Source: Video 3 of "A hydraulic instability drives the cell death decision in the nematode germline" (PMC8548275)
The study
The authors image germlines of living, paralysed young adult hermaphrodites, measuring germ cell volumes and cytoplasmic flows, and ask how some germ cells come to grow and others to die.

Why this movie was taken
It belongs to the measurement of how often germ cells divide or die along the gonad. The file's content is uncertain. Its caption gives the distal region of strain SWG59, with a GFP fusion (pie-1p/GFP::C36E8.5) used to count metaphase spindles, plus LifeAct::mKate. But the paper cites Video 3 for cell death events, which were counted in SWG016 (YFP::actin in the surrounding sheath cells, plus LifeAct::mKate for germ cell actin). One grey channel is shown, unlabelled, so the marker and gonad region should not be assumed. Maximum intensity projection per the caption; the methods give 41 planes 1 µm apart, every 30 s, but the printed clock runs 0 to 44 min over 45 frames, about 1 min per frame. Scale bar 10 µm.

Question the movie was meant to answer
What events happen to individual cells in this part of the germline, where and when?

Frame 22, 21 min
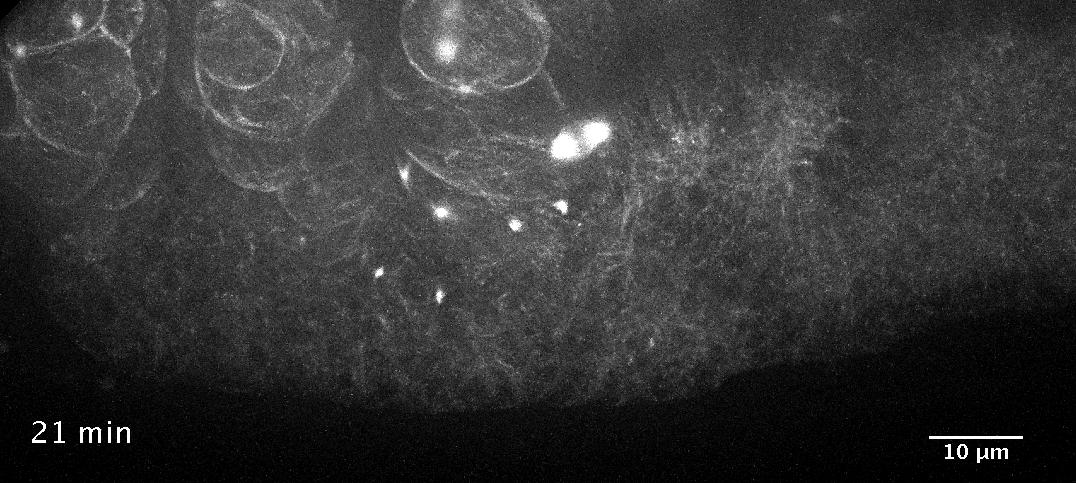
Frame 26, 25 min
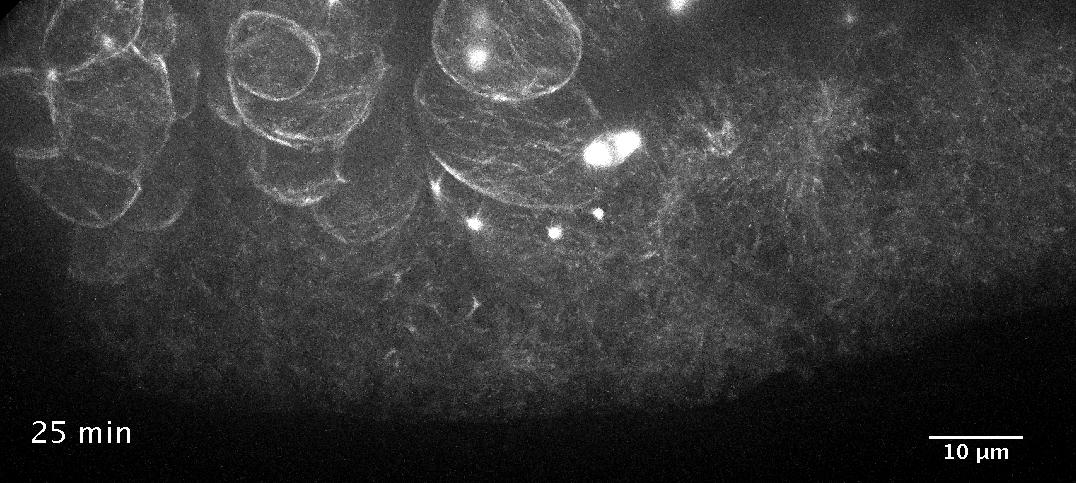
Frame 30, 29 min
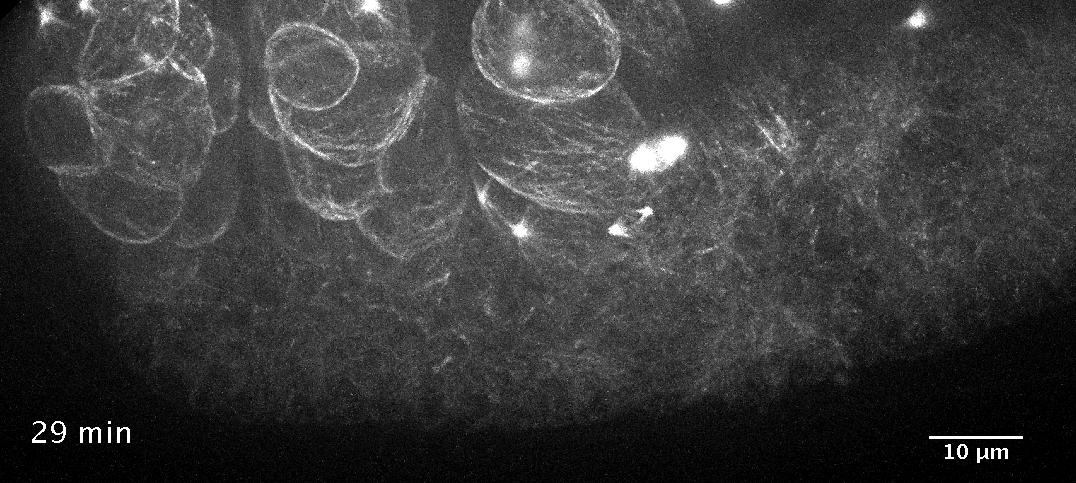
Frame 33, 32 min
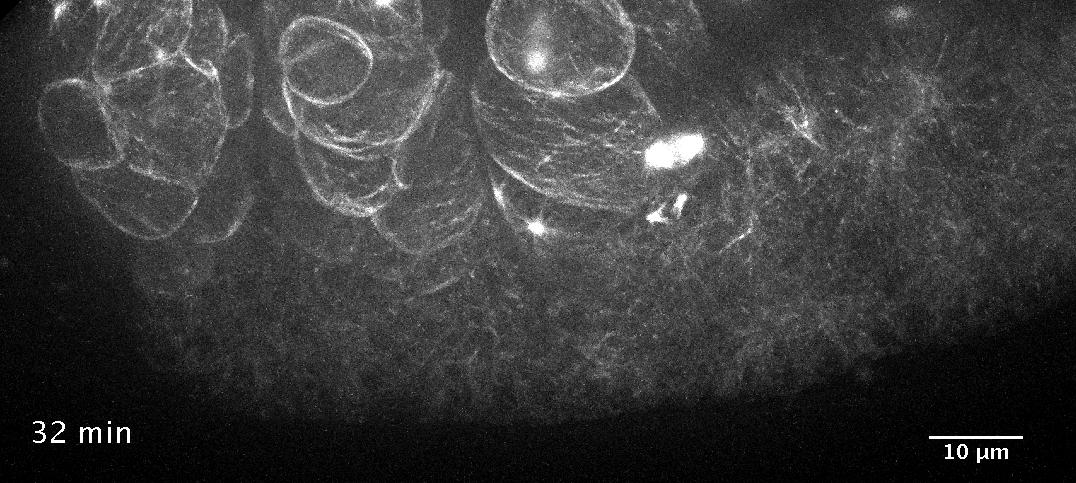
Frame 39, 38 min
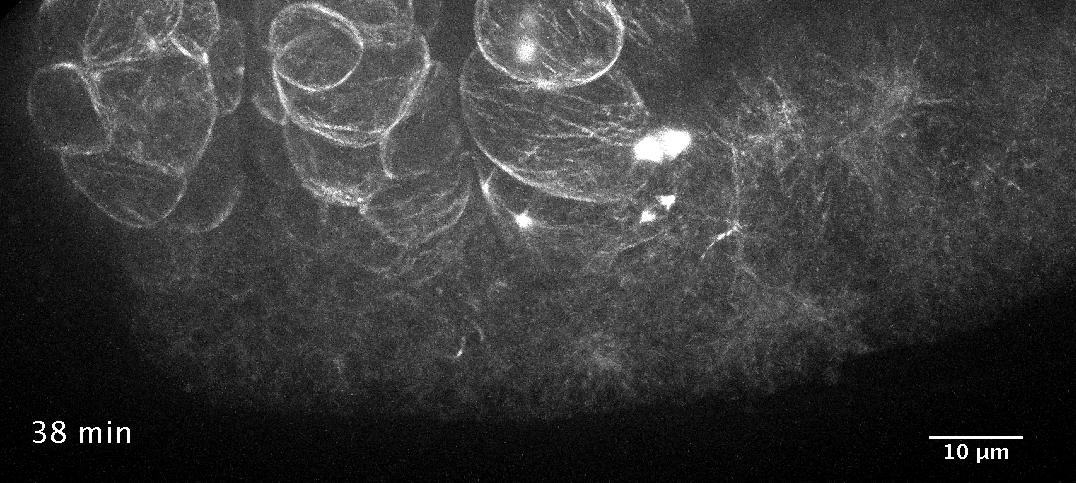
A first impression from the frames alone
Mitotic progression appears to run down in two tissues over the same period. Seen: about twenty compact tubulin foci in the germline at the start fall to a few by frame 13; the last germ cell anaphase starts near frame 18; one later spindle forms but does not separate; several blurred embryonic foci near the rounded end also fade early, and no embryonic anaphase is seen after 4 min. Early embryonic cells normally cycle within tens of minutes. Inference: a shared cause acting on mother and embryos, such as low oxygen, starvation under paralysis, or accumulated light, may slow entry and anaphase while allowing cells already committed to finish. Chance in a small sample, or depth drift, remains possible.

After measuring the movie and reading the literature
Cell division dwindles while a worm is filmed
In this single filmed worm, signs of cell division in part of the germline almost disappear within about 25 minutes, and two of the five division spindles that could be followed, one of them large and probably in an embryo, never pull apart; why this happens was not tested.

Untested first: the cause. No unimaged, oxygenated or fed control exists here, only one animal was seen, and no other opened movie has a spindle marker.

The movie shows microtubules in the mitotic germline with embryos overlapping it. At the start both tissues divide: germ cell pair C separates from 2.5 to 5.4 um (f3-7), and a left-embryo pair from 4.9 to 10.9 um (f2-6). These show that the measurement can find divisions.

In the lower germline, bright foci then fall from 20 to 6 by frame 13, 2 by frame 21 and 0-1 from frame 27. Twenty of 26 bright tracks start by frame 3, and none of the 6 later ones is a convincing new pair. The last clear germ cell anaphase starts at frames 17-18. So the reader's germline decline is real in that region.

Of five spindles followed, three separate and two do not. S1, large and probably embryonic, has separated centrosomes at the start, forms a bipolar spindle by frames 9-12 and remains a 6.3-7.7 um bar for about 33-36 min. Early embryonic mitosis normally takes about 7 min. Spindle B forms at frame 29 and does not separate in the remaining 16 min; its tissue is uncertain. Thus 'committed cells finish' fits three of five.

Several results limit the claim. B assembled a spindle late, so progression had not wholly stopped. Pair G brightens at frames 10-16 and persists: a possible late entry, or a pair coming into focus. The upper strip shows no fall in foci. A divided after S1 had formed. Left-embryo foci vanish while other outlines sharpen, so depth shift may account for part of the embryonic loss. Stable germline texture and brightness argue against blur or bleaching in the lower germline, and drift cannot explain spindles that stay in view undivided.

Food removal alone lowers germline M phase this quickly, and oxygen loss arrests embryos before anaphase, though anoxia should thin the spindle, which is not seen. Light or tetramisole is equally possible. One shared stress is my best reading, at about 45%; two causes (28%) and drift (20%) remain live.

The paper divides metaphase counts by total imaging time and plots rate by position only; it does not report a run-down in the passages read. If it were general, that rate would be low, but one animal cannot show this. What is left as new is a coincidence in one worm: a caution about the assay, made of known effects.

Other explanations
1. Two separate causes (about 28%): ordinary food-removal quiescence in the germline (M-phase cells 7.6 to 2.1 per arm in 30 min; PMC4718729), plus another stress on embryos. For: size and speed match, and A finishes while few cells enter. Against: B also stalls if it is a germ cell; feeding state during imaging was not measured.
2. Depth drift as the main reason for the loss (about 20%): For: about 12 um lateral drift, embryo outlines and pair G appear around f12-16, left-embryo foci are blurred before they go. Against: germline texture is stable; S1, B and a second blastomere focus (f5-45) stay in view without anaphase. Drift cannot explain those.
3. Chance or one unhealthy animal (about 7%): cannot be excluded with n = 1.
Overlapping doubt about S1 (about 10%): it may not be a metaphase spindle. Saturated pixels in its box grow from 105 to 825 and the central dip is nearly gone by f45. Against: two centrosomes approach and form a bipolar bar with a central gap.

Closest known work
Nearest: PMC4718729 (opened). Food removal cuts germ cell M phase from 7.6 to 2.1 per arm in 30 min, with entry blocked. Same: germline loss. Differs: fixed gonads, no embryos, no stalled spindles.
PMC1343549 (opened): anoxic embryos arrest in interphase, prophase and metaphase. Same: absence of anaphase. Differs: imposed anoxia, fixed embryos, no germline.
PMC11706408 (opened): spindle-pole tracking of germ cells under tetramisole; caloric restriction delays mitosis. Same: assay. Differs: no joint germline and embryo stall in the passages read.
Left as new: only the coincidence of both in one mounted animal, n = 1. Nine searches found no such report; specialist imaging papers may lie outside the collection.

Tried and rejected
Bleaching: germline brightness does not fall, though display correction is possible.
General blur: texture stable.
Automated embryo foci counts: unusable after f16, cortical fibres are counted.
Automated trackers for A and C merged on one pole; replaced by local peak pairs.
'No new entry anywhere in the field': withdrawn after the second check, because pair G appears at f10-16 and the upper strip does not decline.
Late weak tracks (f34 on): no paired spindle at those places.

